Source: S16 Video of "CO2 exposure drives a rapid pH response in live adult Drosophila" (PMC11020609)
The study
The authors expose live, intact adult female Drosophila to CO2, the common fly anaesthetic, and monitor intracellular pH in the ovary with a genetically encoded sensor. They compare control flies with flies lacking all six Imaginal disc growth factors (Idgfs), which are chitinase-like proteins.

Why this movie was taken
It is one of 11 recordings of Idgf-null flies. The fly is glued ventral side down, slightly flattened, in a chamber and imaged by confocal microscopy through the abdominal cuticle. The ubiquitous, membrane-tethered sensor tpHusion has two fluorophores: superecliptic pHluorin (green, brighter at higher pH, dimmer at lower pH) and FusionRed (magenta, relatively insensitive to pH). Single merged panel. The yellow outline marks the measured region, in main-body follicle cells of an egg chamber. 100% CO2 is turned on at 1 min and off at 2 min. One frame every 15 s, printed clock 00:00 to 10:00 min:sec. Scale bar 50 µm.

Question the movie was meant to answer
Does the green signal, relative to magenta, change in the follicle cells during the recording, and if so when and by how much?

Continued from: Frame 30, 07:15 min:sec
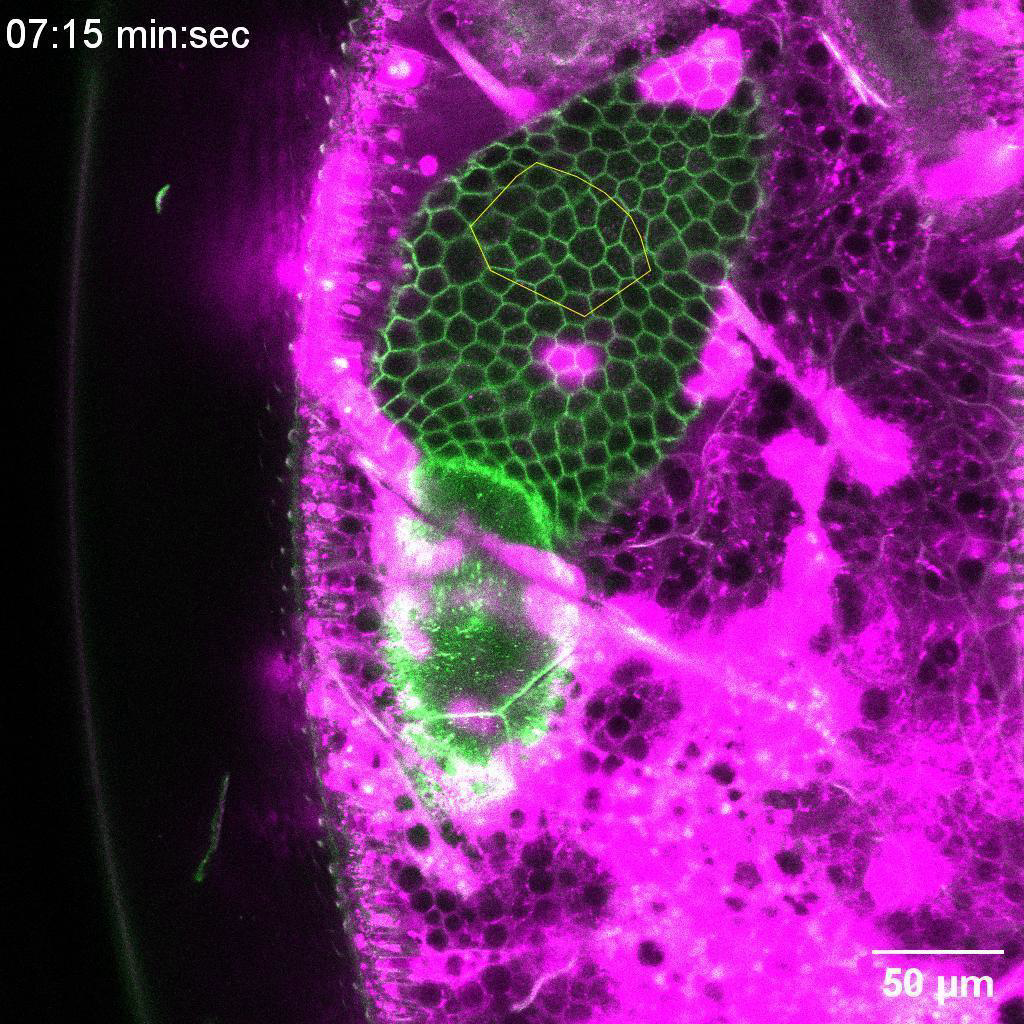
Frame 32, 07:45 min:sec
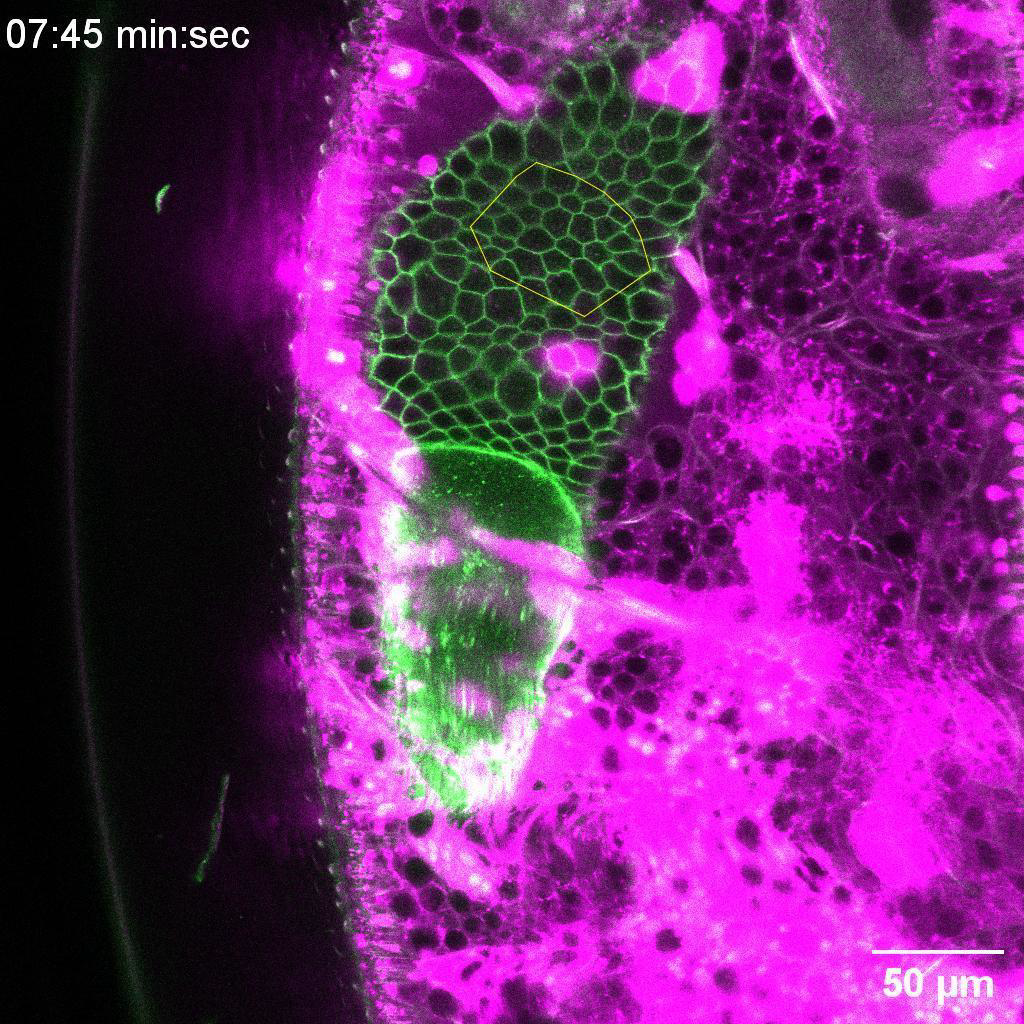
The follicle cells hold their recovered pH while the ovary keeps moving. Border pHluorin at 07:30 and 07:45 is close to its pre-CO2 level and still clearly exceeds FusionRed, with no renewed acidification or overshoot, so mechanical activity has no visible pH cost at this sensitivity.

The large nurse cell advances again at 07:30, and follicle cells between it and the outlined region narrow into rows. By 07:45 most have regained rounder outlines, although the nurse cell remains slightly further forward than at 07:15, and only the rows beside it stay compact. The narrowing was therefore probably part real compression and part chamber motion during the scan. Streaked puncta in the far nurse cells at 07:45, with smearing in tissue beyond them, again suggest motion during scanning.

The chamber's inner flank draws toward the body wall by 07:45, and neighbouring fat body and strongly FusionRed-channel tissue rearrange while the cuticle stays put. Other visceral muscle, perhaps of the gut, may be contributing alongside the ovarian sheath.

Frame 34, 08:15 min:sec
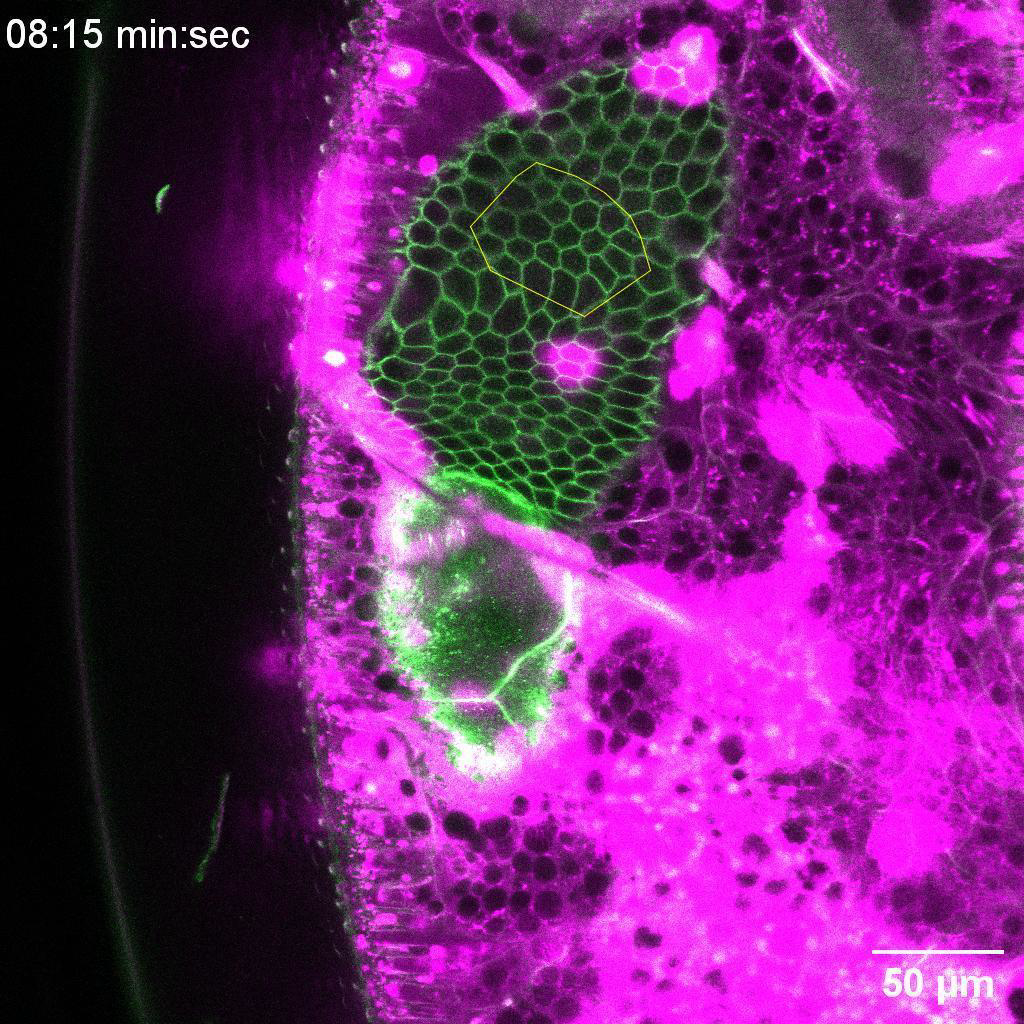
The follicle cells keep their recovered pH while the egg chamber withdraws further toward its nurse-cell end than at any time since the strong strokes began. By 08:00 the large nurse cell slides back about 45 µm, past the stationary band, and a rounded end of the epithelium pulls inward, opening a probable hemolymph-filled gap. By 08:15 the chamber has swung back about 30 µm, closing that gap and bringing the nurse-cell edge just past the band again. This reversal within about 15 s fits muscle contraction and relaxation, probably of the ovarian sheath, rather than follicle-cell migration. Isolated ovaries show several to a dozen contractions a minute [PMC1526757], so frames 15 s apart probably miss some strokes.

Follicle cell borders blur in part of the outlined region at 08:00 and are clearer again at 08:15, but the region's pHluorin does not drop. The sheet curving out of focus there is enough to explain the blur. The steady level now, six minutes after gas-off, suggests a sustained recovery without the Idgfs.

Follicle cell borders show through both the band and the fixed FusionRed-channel patches, so these are probably overlying tissue attached to the body wall.

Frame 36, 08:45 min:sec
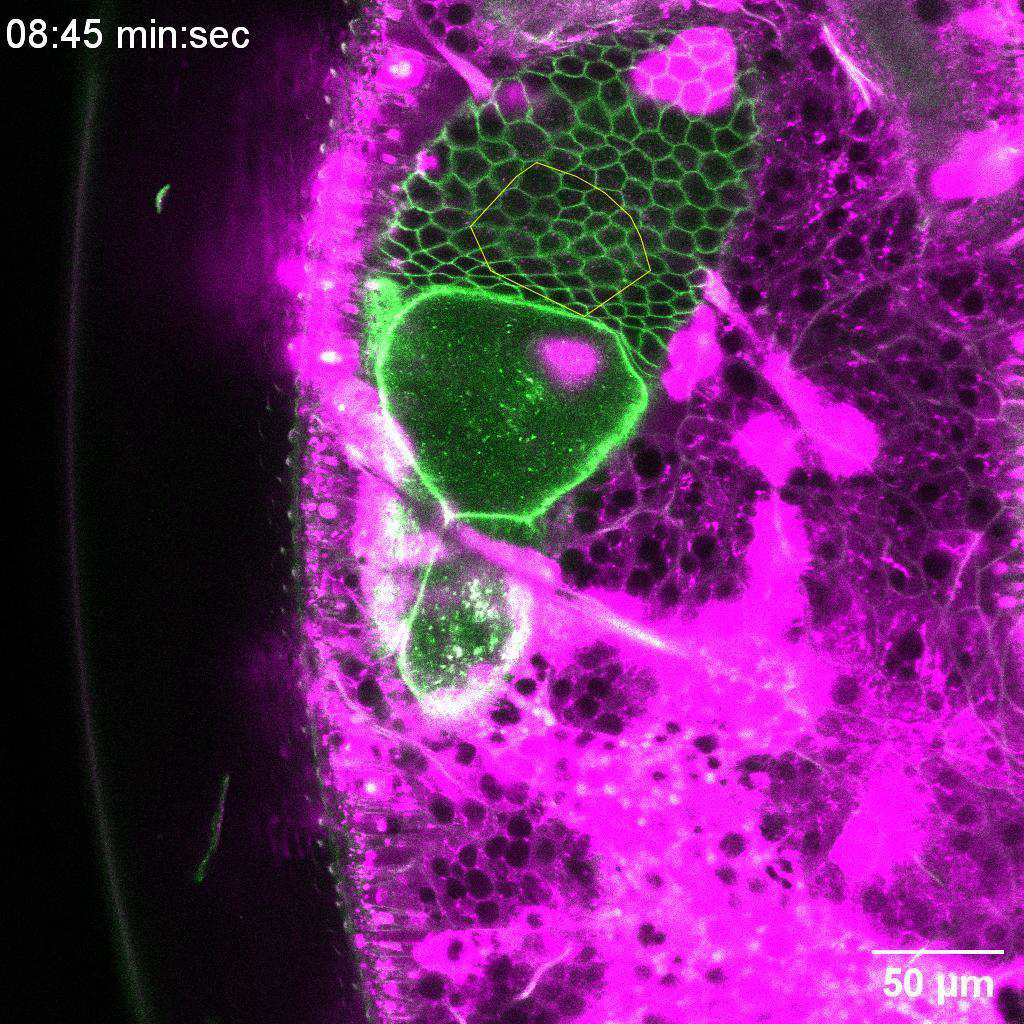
The ovary drives another strong stroke, while the follicle cells keep their recovered pH. The large nurse cell advances about 20 µm past the fixed band by 08:30, then about 50 µm more by 08:45, reaching the tip of the outlined region. Facing follicle cells narrow into tight rows, but the far end of the epithelium shifts much less than the nurse-cell front. Compression alone is unlikely to account for that difference: the chamber is probably also rolling or tilting, carrying part of the sheet out of view. Neighbouring fat body and FusionRed-channel tissue rearrange too, consistent with visceral muscle contraction.

Follicle borders fade into a finer, blurred mesh within part of the outline at 08:45, yet pHluorin averaged over the outline rises rather than falls. A change in cell depth is therefore likelier than renewed acidification, and the rise probably comes from crowded borders and nurse-cell membrane, which is again close enough to affect the measurement.

The stationary patch loses its polygonal outlines once the nurse cell lies there, supporting its identification as overlying tissue.

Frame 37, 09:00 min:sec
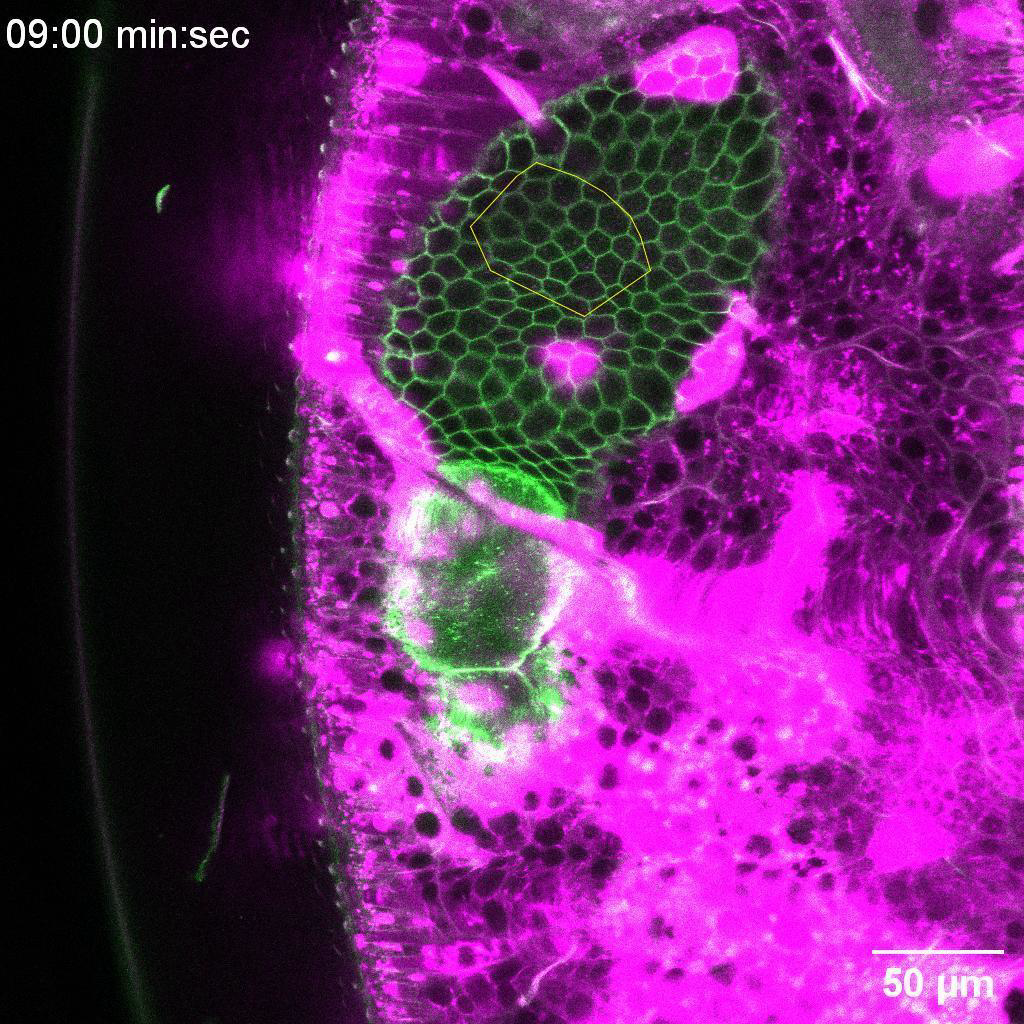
The ovary reverses the 08:45 stroke, and the follicle cells still hold their recovered pH seven minutes after gas-off. Sharp, pHluorin-dominant polygons replace the finer mesh in the outline, confirming that a change in cell depth, not acidification, caused that fading. Nurse-cell membrane has also left the measured region.

The large nurse cell slides back roughly 60 µm, now probably straddling the fixed band: only a crescent remains on the epithelial side, while its flat far membrane, with a three-way junction, has moved a similar distance. The germline cell thus seems to travel nearly whole. Some material beyond the band that I called far nurse cells may at times have been this same cell. The epithelium's opposite end moves far less, while many rows of rounded follicle cells reappear, so unrolling or tilting plus elastic relaxation fits better than a simple slide. Rows beside the nurse cell stay narrow. Streaked puncta and smeared fat body suggest that movement, probably driven by visceral muscle, continued during the scan.

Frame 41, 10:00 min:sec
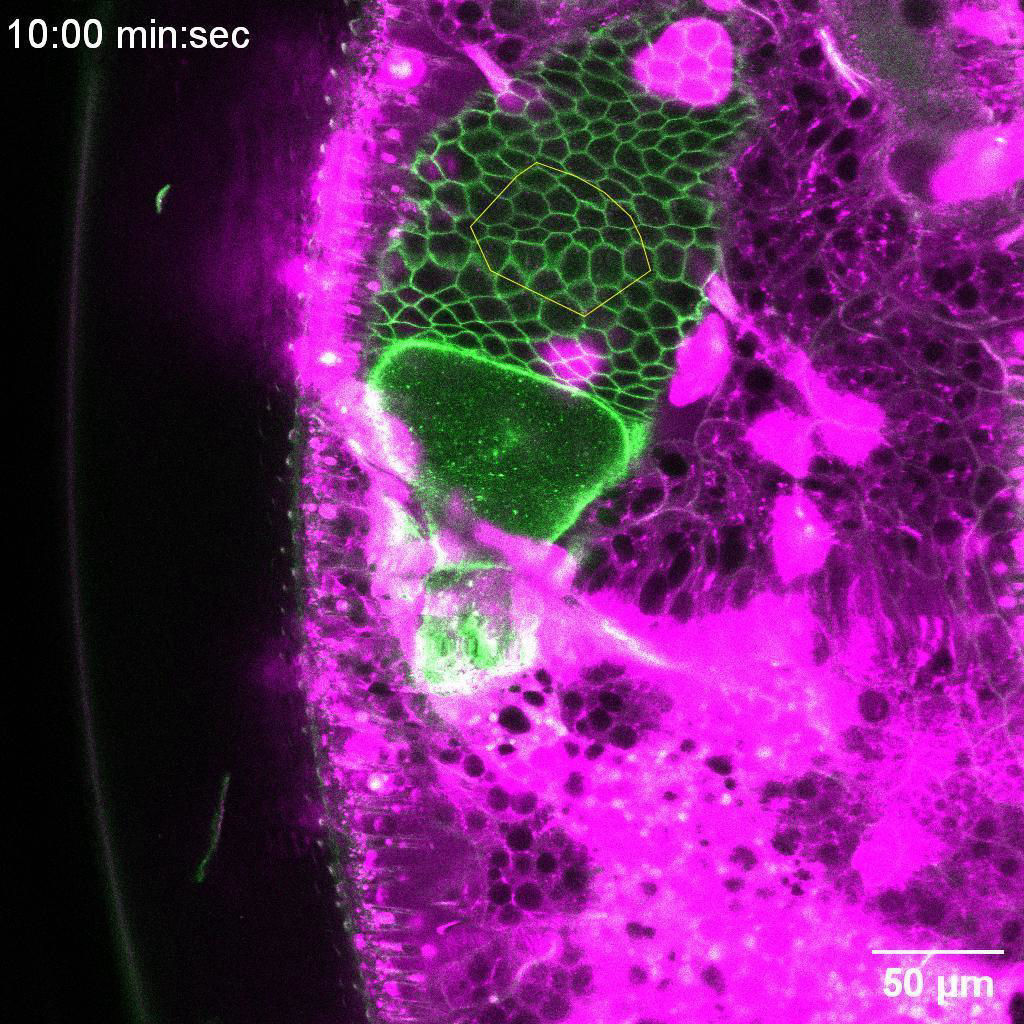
The follicle cells end the recording at a steady, recovered pH, eight minutes after gas-off. Border pHluorin exceeds FusionRed in every frame and stays near its pre-CO2 level to 09:45; the brightening at 10:00 coincides with a large chamber shift, so it is weak evidence for overshoot. The ratio ends roughly a fifth above its start, but mostly because FusionRed has fallen by more than a tenth, probably through bleaching. Without the six Idgfs, CO2 still produced a rapid acidification that fully reversed. Its size in pH units needs calibration.

The ovary keeps contracting in strokes. The large nurse cell barely moves by 09:15, advances about 20 µm by 09:30, retreats by 09:45, then surges about 40 µm by 10:00. Its far membrane hardly shifts during the 09:30 advance but appears to follow the final surge, so the cell travels nearly whole only in some strokes; the others probably involve stretching or tilting. Facing follicle cells narrow each time without visible tearing, and smeared fat-body droplets at 09:45 fit broader visceral muscle activity.

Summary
The follicle cells, the epithelium that builds the eggshell, share an egg chamber with probable nurse cells. CO2 probably arrives through tracheae, enters the cells and hydrates to bicarbonate and protons, which quench pHluorin. Before the gas, pHluorin exceeds FusionRed at follicle-cell borders. By 01:15 it has nearly halved, by 01:30 FusionRed dominates, and the fall slows to a minimum at 02:00, as the gas goes off. pHluorin is already slightly up at 02:15, reaches about half its starting level by 03:15, regains it by about 05:00, then holds to 10:00. CO2 washout probably drives this recovery, with acid extrusion perhaps helping. The probable nurse cells acidify and recover in step.

The chamber moves before the gas and still shifts at 01:15, is almost still from 02:00 to 02:30, jolts again at 02:45 and makes strong strokes from 05:30. Ovarian muscle probably drives these, and the epithelium deforms and rebounds without visible tearing.

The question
Yes: pHluorin falls relative to FusionRed in the follicle cells within about 15 s of the CO2 label, reaches its minimum at 02:00 and recovers after gas-off. The key frames are 01:00–02:00 for the fall, 02:00–02:30 for the turn and 02:30–05:00 for the recovery; 03:15 shows it about half done.

By how much: in the outlined cells the displayed pHluorin/FusionRed ratio falls by about 45% by 01:15, two thirds by 01:30 and 80% by 02:00 (nearer 90% if background is subtracted). Almost all of this is pHluorin, because FusionRed hardly changes. The ratio is back at baseline by about 04:30–04:45 and ends roughly a fifth above it, but FusionRed has by then dropped by more than a tenth, probably through bleaching, while pHluorin is near its start. There is thus no convincing overshoot. A pH value needs calibration. Movement, focus, the measured outline being moved at 01:45 and nurse-cell membrane near it (06:45, 08:45) add error. One Idgf-null fly cannot show a genotype difference.

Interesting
1. Recovery may be faster without the Idgfs. Measured the same way, this fly and two other Idgf-null recordings (S13, S14) regain half the lost ratio at 02:45–03:30, against 04:00–05:00 in three controls (S1, S3, S4), although all fall by roughly 60–80% and bottom out by 02:00. Confidence is low to moderate: three flies each, and gas clearance, mounting or movement may differ. Measuring all 22 recordings, with chamber CO2 logged and Idgfs restored, could test it.

2. Chamber movement nearly stops late in the CO2 pulse and returns as pH recovers. Acidification, CO2 acting on nerve or muscle, or low oxygen could stop contraction; 100% CO2 also removes oxygen. Confidence is moderate that movement returns, low for the link, because isolated ovaries contract irregularly, several to a dozen times a minute [PMC1526757], too fast for 15 s frames. Nitrogen exposure, faster imaging and a muscle calcium sensor would separate these causes.

3. Follicle cells next to the large nurse cell repeatedly narrow and regain rounder outlines (06:45–07:15, 07:30–07:45, 08:45–09:00), suggesting an elastic epithelium. Confidence is moderate: rolling and scan distortion contribute. Fast volumetric imaging with labelled membranes, basement membrane and sheath muscle could measure true strain and whether Idgf loss alters it.

